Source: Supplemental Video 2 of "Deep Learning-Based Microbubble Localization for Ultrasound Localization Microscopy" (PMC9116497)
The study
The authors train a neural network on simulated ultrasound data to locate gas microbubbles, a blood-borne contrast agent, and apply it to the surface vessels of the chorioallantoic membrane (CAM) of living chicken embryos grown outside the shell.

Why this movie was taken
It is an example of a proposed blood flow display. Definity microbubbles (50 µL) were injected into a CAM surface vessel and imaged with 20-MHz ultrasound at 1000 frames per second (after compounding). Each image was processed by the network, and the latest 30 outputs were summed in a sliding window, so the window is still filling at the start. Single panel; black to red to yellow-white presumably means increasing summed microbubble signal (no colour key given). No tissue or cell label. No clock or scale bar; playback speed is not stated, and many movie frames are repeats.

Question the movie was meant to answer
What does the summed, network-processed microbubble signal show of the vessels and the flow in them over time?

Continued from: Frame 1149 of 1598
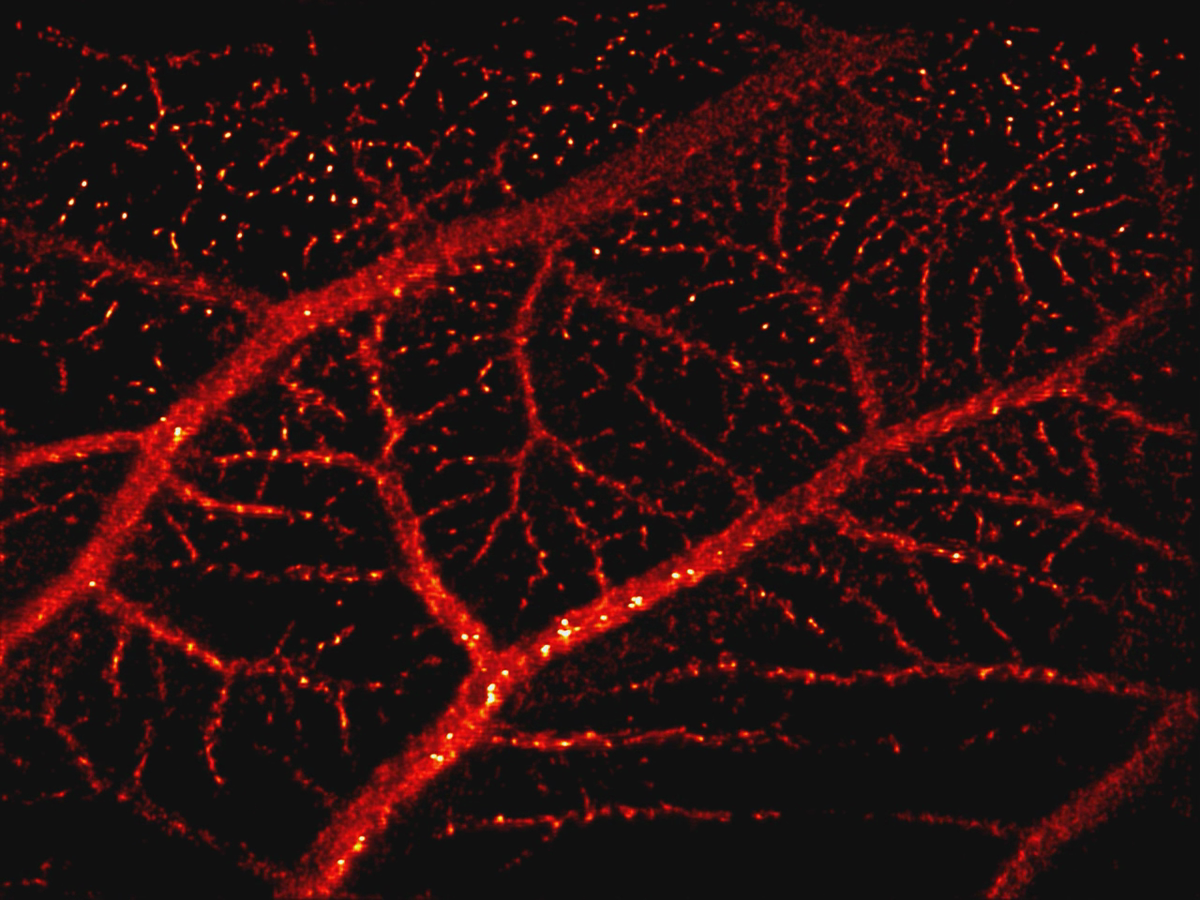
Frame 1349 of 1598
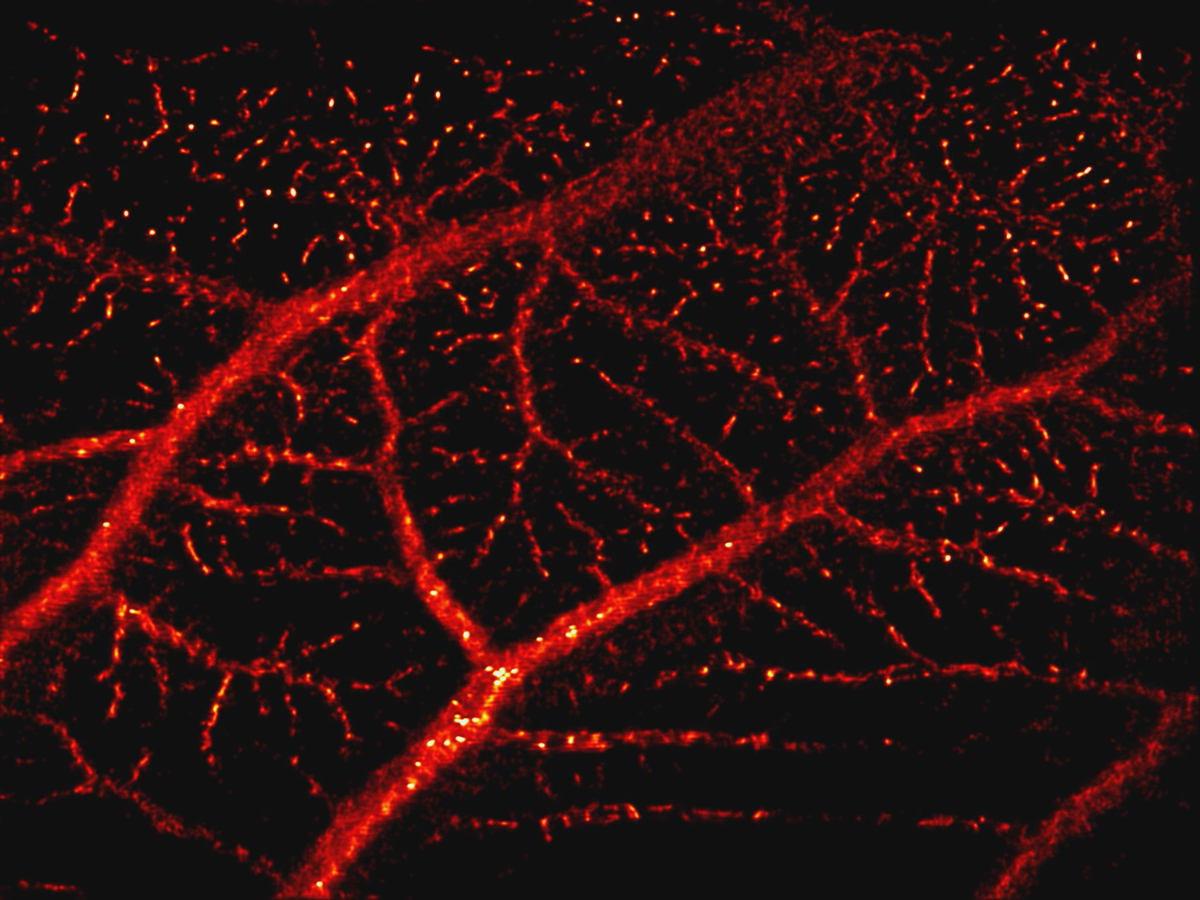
Blood runs through the peak of its faster phase and then slows again. At first the arteries are diffuse, their twigs form lines and the fan's spokes are well linked. The probable venous side stays quick longer: speckle in the trunk's tributary peaks after the arterial branches, the thin arm's upper part becomes a continuous line, and its lower tributary links up toward the arm. That lag is what a pulse delayed by the plexus would give, though 30 ms samples of few bubbles also vary.

By the end, flow in the wide vessel's long side branches has fallen to little more than half its peak, the curved vessel is narrower and grainier in its middle, its twigs are patchy and the fan has broken back into dots. Another diastole is therefore under way, even though the broad end and the wide vessel still look diffuse.

The thicker arm keeps delivering bubbles to the confluence. Strong spots repeatedly gather on it just above the fork while others occupy the junction and upper trunk, but groups cannot be followed from one to the other, so delivery in bursts is not established.

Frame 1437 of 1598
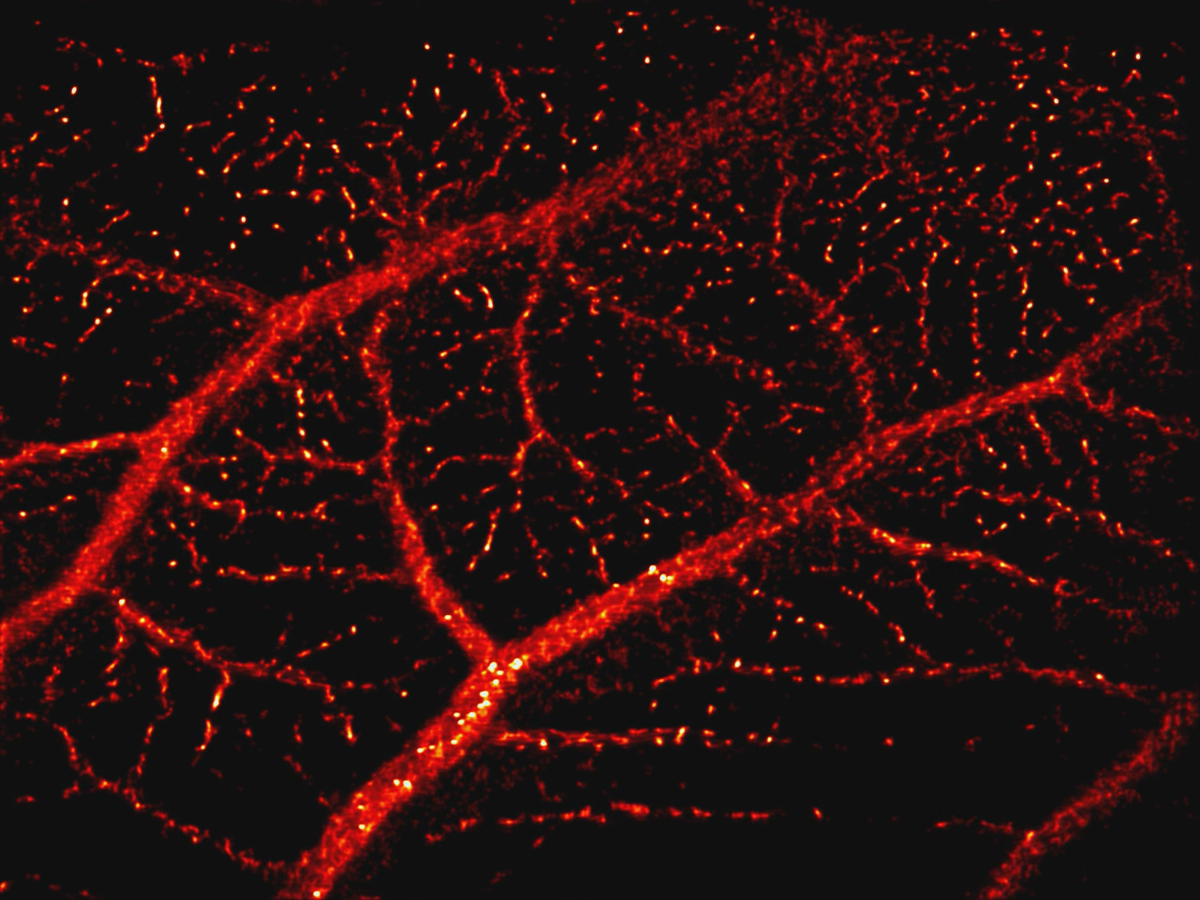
Blood slows to the bottom of another diastole. Around the fan, short streaks shrink to separate dots, and the twigs of the curved vessel's lower branch break into beads. Between the curved vessel and the thin arm, one small vessel becomes a row of bright dots, as expected of bubbles creeping in single file. The large arteries slow too: the curved vessel's middle part is narrow, its broad end and the wide vessel across the trunk turn grainier, and speckle in the wide vessel's long side branches is down to less than half its recent peak. The thicker arm and the trunk's tributary also slow, so arteries and veins are both near their minimum.

On the probable venous side, strong spots advance down the thin arm, bunch just above the fork, then largely clear from it as the junction and upper trunk fill. This is the sequence drainage predicts, now clear for the thin arm. A thicker-arm tributary joins from beads into a nearly continuous line although flow is slow, so uneven sampling of few bubbles is the likelier reason.

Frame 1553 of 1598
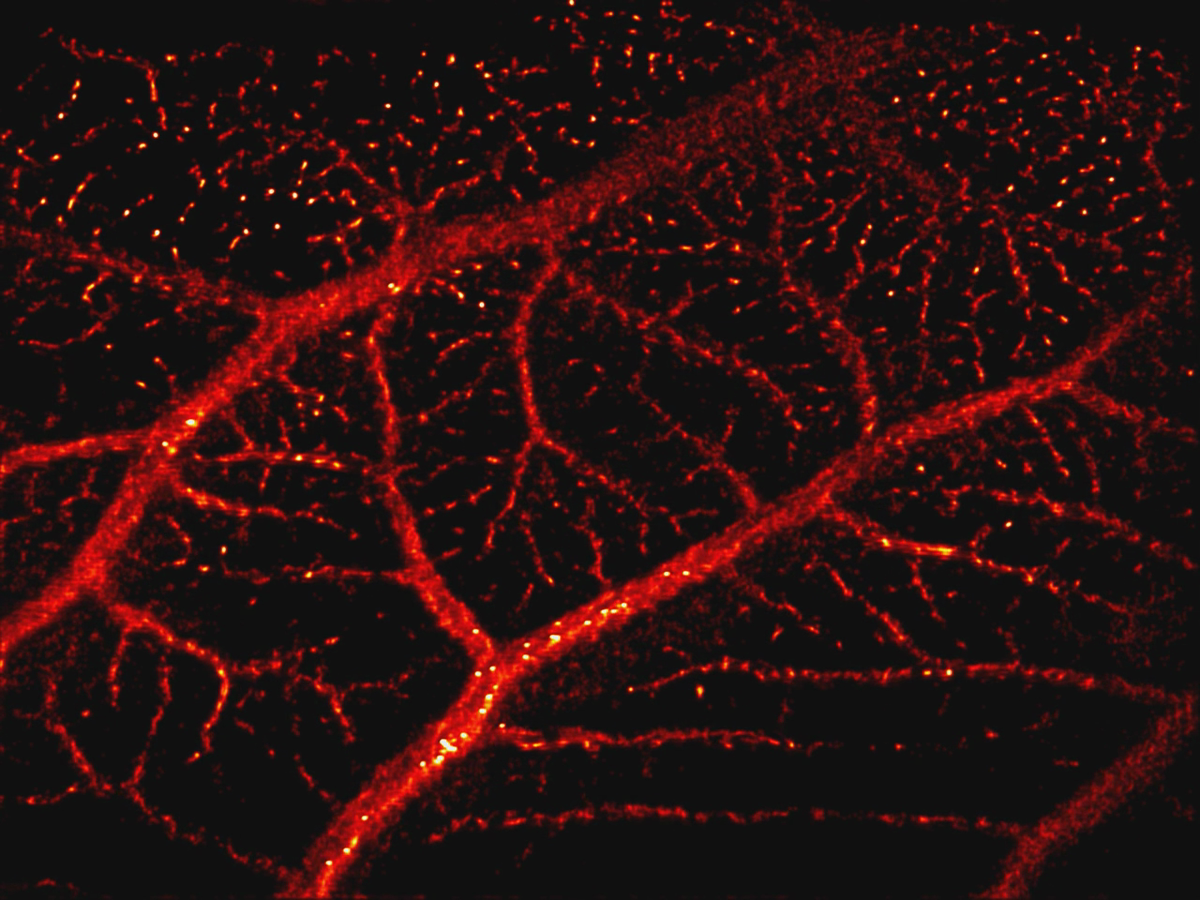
Blood passes its slowest point, again about 400 ms after the last, and speeds up for a fourth time, further support for a heartbeat. The curved vessel and the wide vessel across the trunk first narrow and turn grainy while their twigs stay beaded. The broad end then spreads into a diffuse cloud, the wide vessel follows, and twigs link into lines afterward. The fan relinks late, below a faint band from the broad end, again suggesting an arteriolar feed. Many dots remain in the outer plexus, so capillary recovery is partial.

The lower of the two long parallel vessels beside the trunk now runs nearly unbroken to the wide vessel, without clearly reaching the trunk. Speckle in it moves away from the wide vessel, so it is probably an arterial branch, interleaved with the venous tributary above it, whose blood runs the opposite way into the trunk.

Strong spots gather low on the thin arm, close on the fork, then clear, repeating the drainage sequence at about the speed of this arm's slow-phase flow. Strong spots persist on the curved vessel near its side branch even in this faster flow.

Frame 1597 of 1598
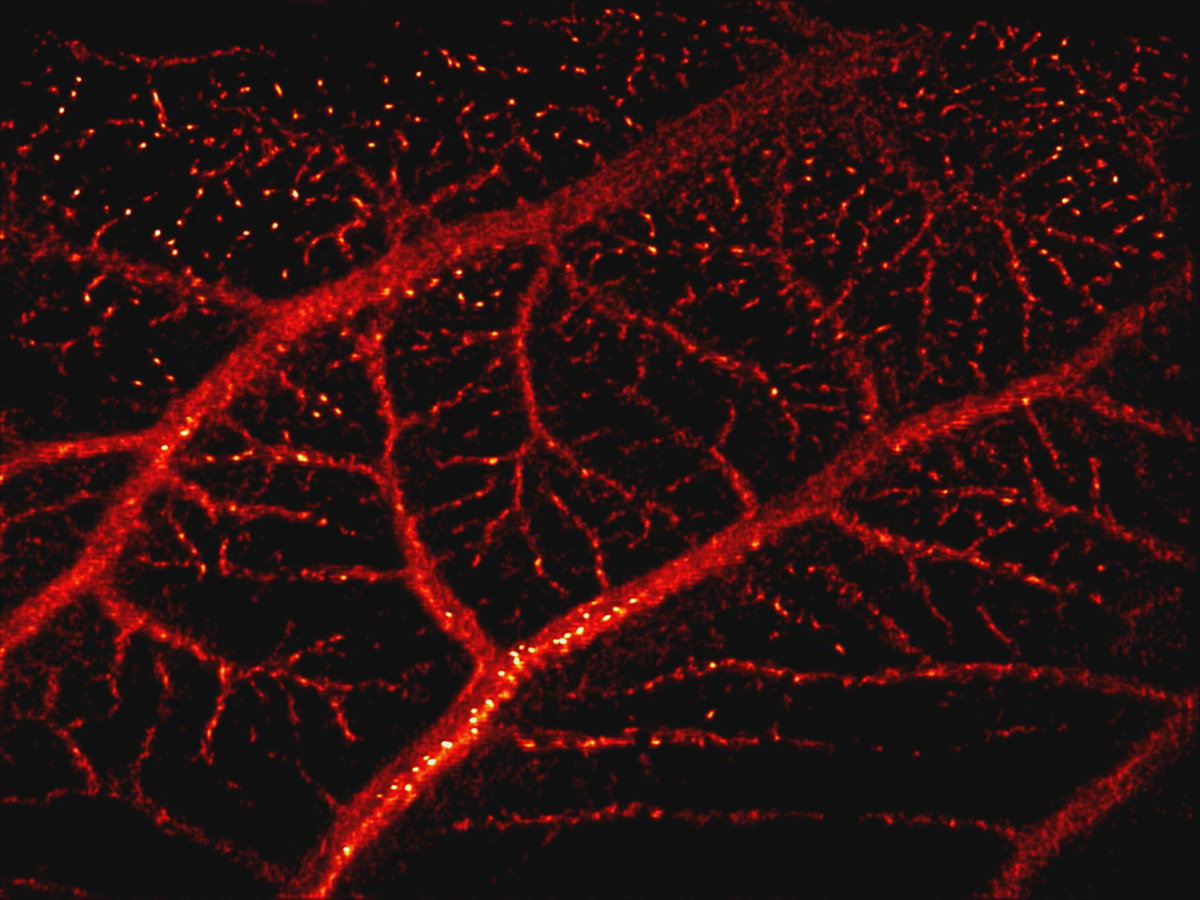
Blood remains in its faster phase in the larger arteries, and the quickening now seems to reach the probable venous side. The curved vessel becomes diffuse farther along its length and loses a strong spot from its middle. The thin arm's two left-hand tributaries then link more fully to the arm, while a thicker-arm tributary loses its brightest streak and evens out. This again fits a pulse delayed by the plexus, though few bubbles pass in 30 ms. Many outer plexus dots persist.

On the thicker arm, strong spots clear and reappear above the fork and along the trunk, fitting continued drainage. The lower-branch twigs turn patchy again. Since speckle in the wide vessel's long side branches is still near its fastest, faster bubbles leaving gaps are likelier than the start of easing.

Overall, the display supports pulsatile arterial supply and a venous confluence. The movie spans about 1.6 s and four slow-fast swings of about 0.4 s, or roughly 150 beats per minute if each frame is 1 ms. Flow directions in the unprocessed images agree with the vessel identities; absolute velocity remains unmeasured without a scale.

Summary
The chick's chorioallantoic membrane exchanges gas through a capillary plexus between arteries and veins. Bubbles confined to the blood traced these perfused vessels. By frame 41, with the 30-image window full, they outlined a forked vessel, a curved vessel and finer branches. Brightening before then reflected window filling, not rising perfusion. The window filled in 30 movie frames, so each frame is one image, about 1 ms, and the movie spans about 1.6 s.

Flow then pulsed about every 400 ms, roughly 150 beats per minute, close to the 2-3 Hz reported for CAM vessels (PMC10461750). Slow phases, when streaks broke into dots, bottomed near frames 230, 635, 1020 and 1450. Recoveries were visible by frames 341, 725, 1149 and 1553. The curved vessel's broad end and the vessel across the trunk usually turned diffuse first, then twigs relinked, and parts of the plexus and the probable venules followed. This order suggests arterial supply.

In the forked vessel, both arms drain to the fork and into the trunk, a venous confluence. Strong spots closing on the fork along the thin arm (frames 1437, 1553) agree. The vessel layout itself did not visibly change.

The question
Largely for structure, partly for flow. The summed signal clearly shows which vessels are perfused and how they branch: large lumens, side branches and fragments of the plexus (frames 41, 1149, 1597). It also shows flow changing over time, as beads and dots alternate with lines and streaks (compare frames 649 and 725–825), and this gives a beat period.

It shows direction only weakly. Strong spots are brief detections, and most cannot be linked into tracks. The unprocessed movie of the same recording (supp1) settles direction: speckle runs down both arms to the fork, away from the broad end of the curved vessel and out along the curved vessel's branches. Of the three long side vessels near the trunk, the middle one drains into it, and the upper and lower ones carry blood out of the wide vessel. Artery and vein are inferred from these directions.

It does not measure velocity. There is no scale, brightness mixes bubble number, dwell time and detection strength, and some plexus dots may be false detections.

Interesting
1. Pulsation reaches the veins with a lag. In the unprocessed movie, speckle speed in the trunk's tributary, the thin arm and the thicker arm swings about 30–45 ms after the arterial side branch, roughly a tenth of a beat. The trunk's tributary still varies more than twofold. A low-resistance plexus may only partly damp the pulse. A similar venous delay has been reported (PMC10461750). Sure of the swings, fairly sure of the lag, which varies between beats. Test: simultaneous ECG, comparing phase along many vessels.

2. Strong spots favour the forked vessel over the curved one at nearly every phase of the beat, and crowd the lower arms and trunk (frames 41, 1597). Slower venous flow, bubble clusters or better detection at that depth could each cause this. Fairly sure of the pattern, unsure of the cause. Test: track bubbles from each arm in unsummed data, with optical imaging of fluorescent bubbles.

3. Plexus dots fall in number in faster phases, but dozens stay compact (frames 1149, 1597). Capillary perfusion may be uneven, with bubbles creeping or briefly stalled. Low confidence, as false detections could look alike. Test: image before injection, and film red cells and bubbles together at high speed.

4. The beat is slow: embryos in the second half of incubation average about 206–231 beats per minute in the shell (PMC6891743). Cooling, a younger embryo or the injection could explain it, or a frame interval shorter than 1 ms. Test: record temperature and ECG during imaging.

